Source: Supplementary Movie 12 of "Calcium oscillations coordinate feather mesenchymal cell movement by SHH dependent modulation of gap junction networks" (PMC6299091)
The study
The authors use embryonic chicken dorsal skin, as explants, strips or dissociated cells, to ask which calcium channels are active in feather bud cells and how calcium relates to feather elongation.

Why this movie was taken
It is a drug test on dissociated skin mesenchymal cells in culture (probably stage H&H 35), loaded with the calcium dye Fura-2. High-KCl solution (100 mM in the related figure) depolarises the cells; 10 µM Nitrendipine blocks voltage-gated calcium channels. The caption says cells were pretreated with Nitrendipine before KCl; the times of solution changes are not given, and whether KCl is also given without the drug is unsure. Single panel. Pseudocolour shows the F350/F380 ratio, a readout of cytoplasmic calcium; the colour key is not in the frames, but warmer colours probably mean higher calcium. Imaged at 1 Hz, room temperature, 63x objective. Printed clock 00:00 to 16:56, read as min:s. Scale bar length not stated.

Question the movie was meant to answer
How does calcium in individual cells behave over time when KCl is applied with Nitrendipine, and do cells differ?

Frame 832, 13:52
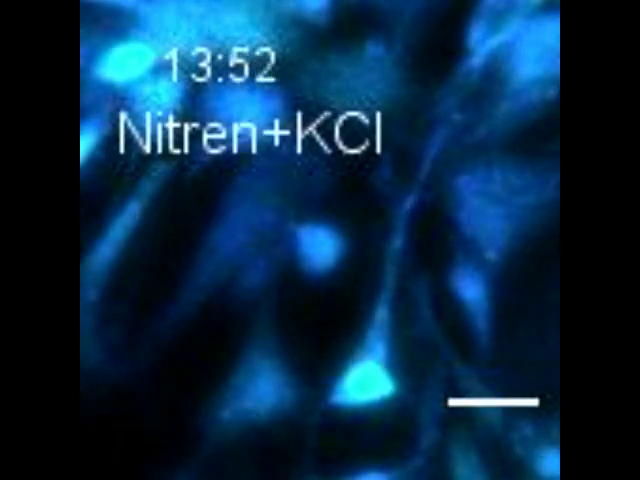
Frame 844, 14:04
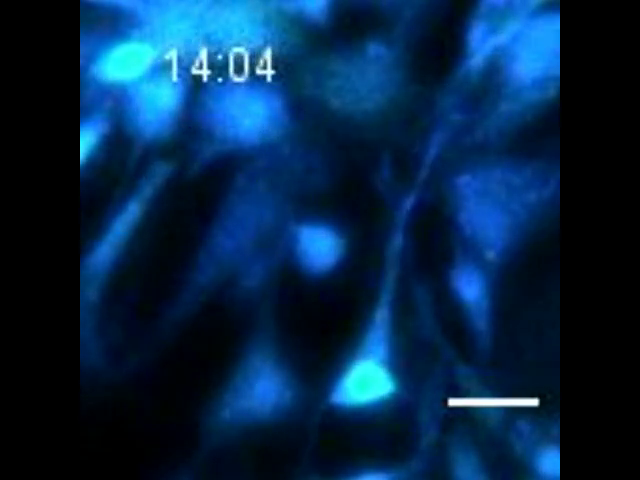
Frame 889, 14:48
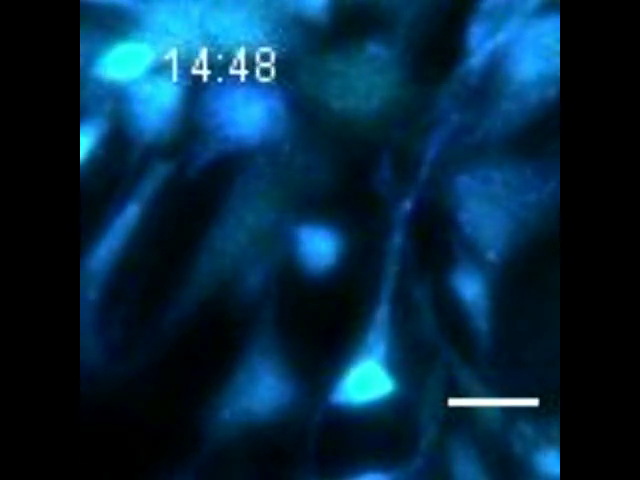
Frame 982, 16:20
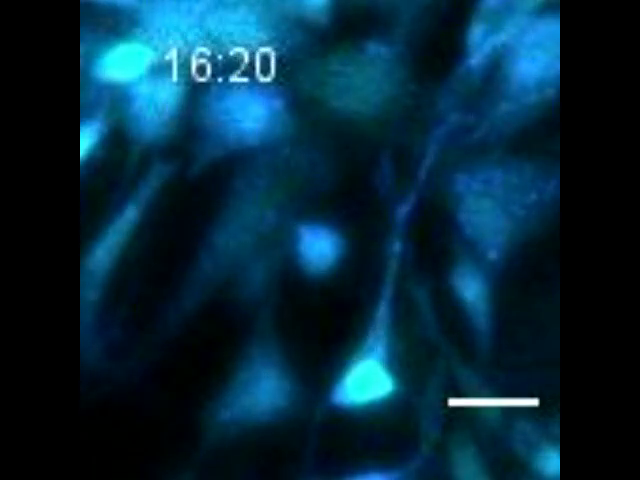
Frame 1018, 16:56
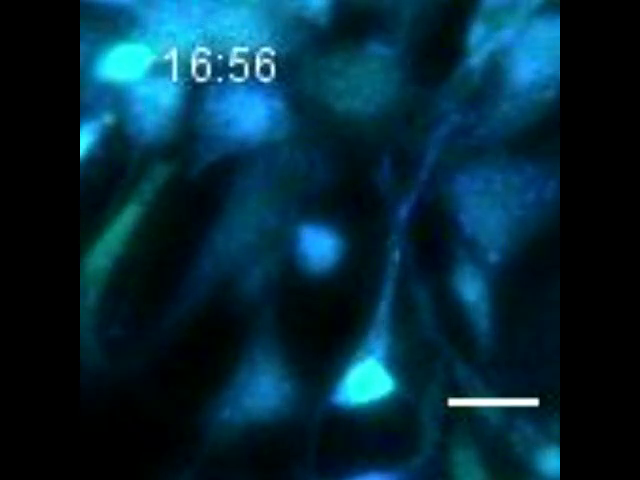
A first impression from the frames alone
A cell with no clear KCl response raises its own calcium slowly and holds it. Seen: the spindle cell gives only the slight flicker that dim background also shows at the three KCl-alone pulses. From about 16:04 its Fura-2 ratio climbs, steepens near 16:28-16:40 and is still high at 16:56, while the rounded, triangular and compact cells barely change. Known: slow rises without voltage-gated entry usually involve IP3-driven store release with store-operated entry. Inference: lack of a KCl response may mark a cell type with a different calcium source rather than an inactive cell. Failing clearance or early damage is also possible because no return is seen.

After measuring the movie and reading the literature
Thin skin cell shows late slow calcium rise
In the last minute of a drug-test movie, 1 of 8 measured chick skin cells, a thin one, slowly raises its calcium, the kind of long-lasting rise the source paper already describes in these cultures; contrary to the first reading, the cell also gives a small step at all 3 KCl pulses.

What cannot be tested comes first: the movie gives only a colour-coded ratio, so the two wavelengths, the channel involved and the cell's health are out of reach, and recording stops before any return.

The late rise is real in one thin spindle cell, 1 of 8 scored. On a hue scale tied to the printed Fig. 3c trace it goes from 0.54 to 0.77, creeping from 16:04, steepening at 16:30-16:40 and levelling for the last 16 s. It rises together along the cell; the other seven change by 0.05 or less. The level is not extraordinary: the same cell began at 0.86. One measurement counsels caution: at equal ratio the cell is 25% dimmer at the end than early on, which bleaching, sliding of the cell or dye loss could cause.

The 'no KCl response' half fails. The spindle steps up at 3 of 3 KCl-alone pulses, by 0.04-0.08, against 0.4-0.6 in the triangular cell. Scattered light may contribute at the first pulse, where the dim flank changed more than the cell, and the excess over the flanks is near noise in places. Still, KCl silence cannot be used to define this cell, so the inference of a different calcium source loses its premise.

Slow rises are common in these cultures. A right-edge cell in this movie rises at 406-470 s. In Movie 7, 8 of 8 ROIs, including a spindle, rise and fall before any KCl or drug. This precedent is imperfect: all 13 pre-KCl events fall in the first 280 s, so some may reflect the start of recording. Movie 36 shows prolonged Fluo-4 increases in 67 of 185 segments, single wavelength and with movement not excluded.

A rival grew on checking. Each of three blocker washouts, two here and one with lanthanum in Movie 13, is followed by a strong slow rise in one cell about 2-2.5 minutes later. This was noticed afterwards, in a different cell each time, and no matched untreated record exists. I put a long-lasting fluctuation of the known class at 67%, washout rebound at 20%, damage or dye loss at 9% and focus artefact at 4%.

The paper already reports the class: 'uncoordinated, spontaneous, and long-lasting' fluctuations and 'sustained Ca2+ elevations' attributed to CRAC channels. Fig. 3a plots slow rises, and Fig. 3f shows a cell with little KCl response and a slow rise that stays up. It does not discuss this cell; Fig. 3c plots another one. The nearest other paper opened, PMC6927941, describes slow store-linked events in neurons. This is one more example of reported behaviour, with its mechanism untested.

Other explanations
(1) Delayed rebound after blocker washout, about 20% (raised after the scan). FOR: each of the 3 blocker washouts in two movies is followed by a strong slow rise in one cell about 2-2.5 min later: 270->406 s and 842->988 s in the main movie, about 250->394 s in Movie 13 after lanthanum. AGAINST: noticed after the fact; a different cell each time; the spindle did it after 1 of 2 drug rounds; another main-movie event (triangle, 480 s) comes at 210 s and is abrupt; slow rises occur without drug in Movie 7. No untreated recording of matched late time was available.
(2) Early damage, failed clearance or dye loss, about 9%. FOR: no return filmed; -25% brightness at matched ratio. AGAINST: shape kept, ratio levels at 0.77, below its own starting 0.86.
(3) Focus, thickness or light artefact, about 4%: one cell only, simultaneous along it.
(4) First reader's reading, KCl silence marks another calcium source: its premise fails at 3 of 3 pulses. Scattered cluster light may add to the steps, but equal ratio change in bright spindle and dim flank at pulse 2 (0.034, 0.033) argues against scatter alone (inference); at pulse 1 the flank changed more (0.16 versus 0.05), so there scatter probably contributes.

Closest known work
PMC6299091 (source, opened): same cells and dye; spontaneous long-lasting fluctuations and sustained elevations, attributed to CRAC channels; Fig. 3f shows nearly the same pattern. Left as new: only this one cell's timing, about 2.5 min after drug washout. PMC6927941 (opened at passages): striatal neurons, spontaneous slow events up to about 300 s with IP3 release and store-operated entry; similar kinetics, different cell type. PMC4999807 and PMC5397732 (abstracts only): spontaneous oscillations in mesenchymal stem cells.

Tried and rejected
Travelling wave: half-rise within 988-992 s everywhere. Field-wide lamp, drift or focus change: 7 of 7 other scored cells change by 0.05 or less. KCl steps as background only: not supported, though scatter may contribute. My first statement that Movie 13 lacks slow rises: withdrawn after the block scan. Discarded scan hits: one at the scale-bar end (446,402), two in Movie 7 at 758 s, taken as recovery after KCl. The label area was masked. Saturated cells (display near 255) were not scored.

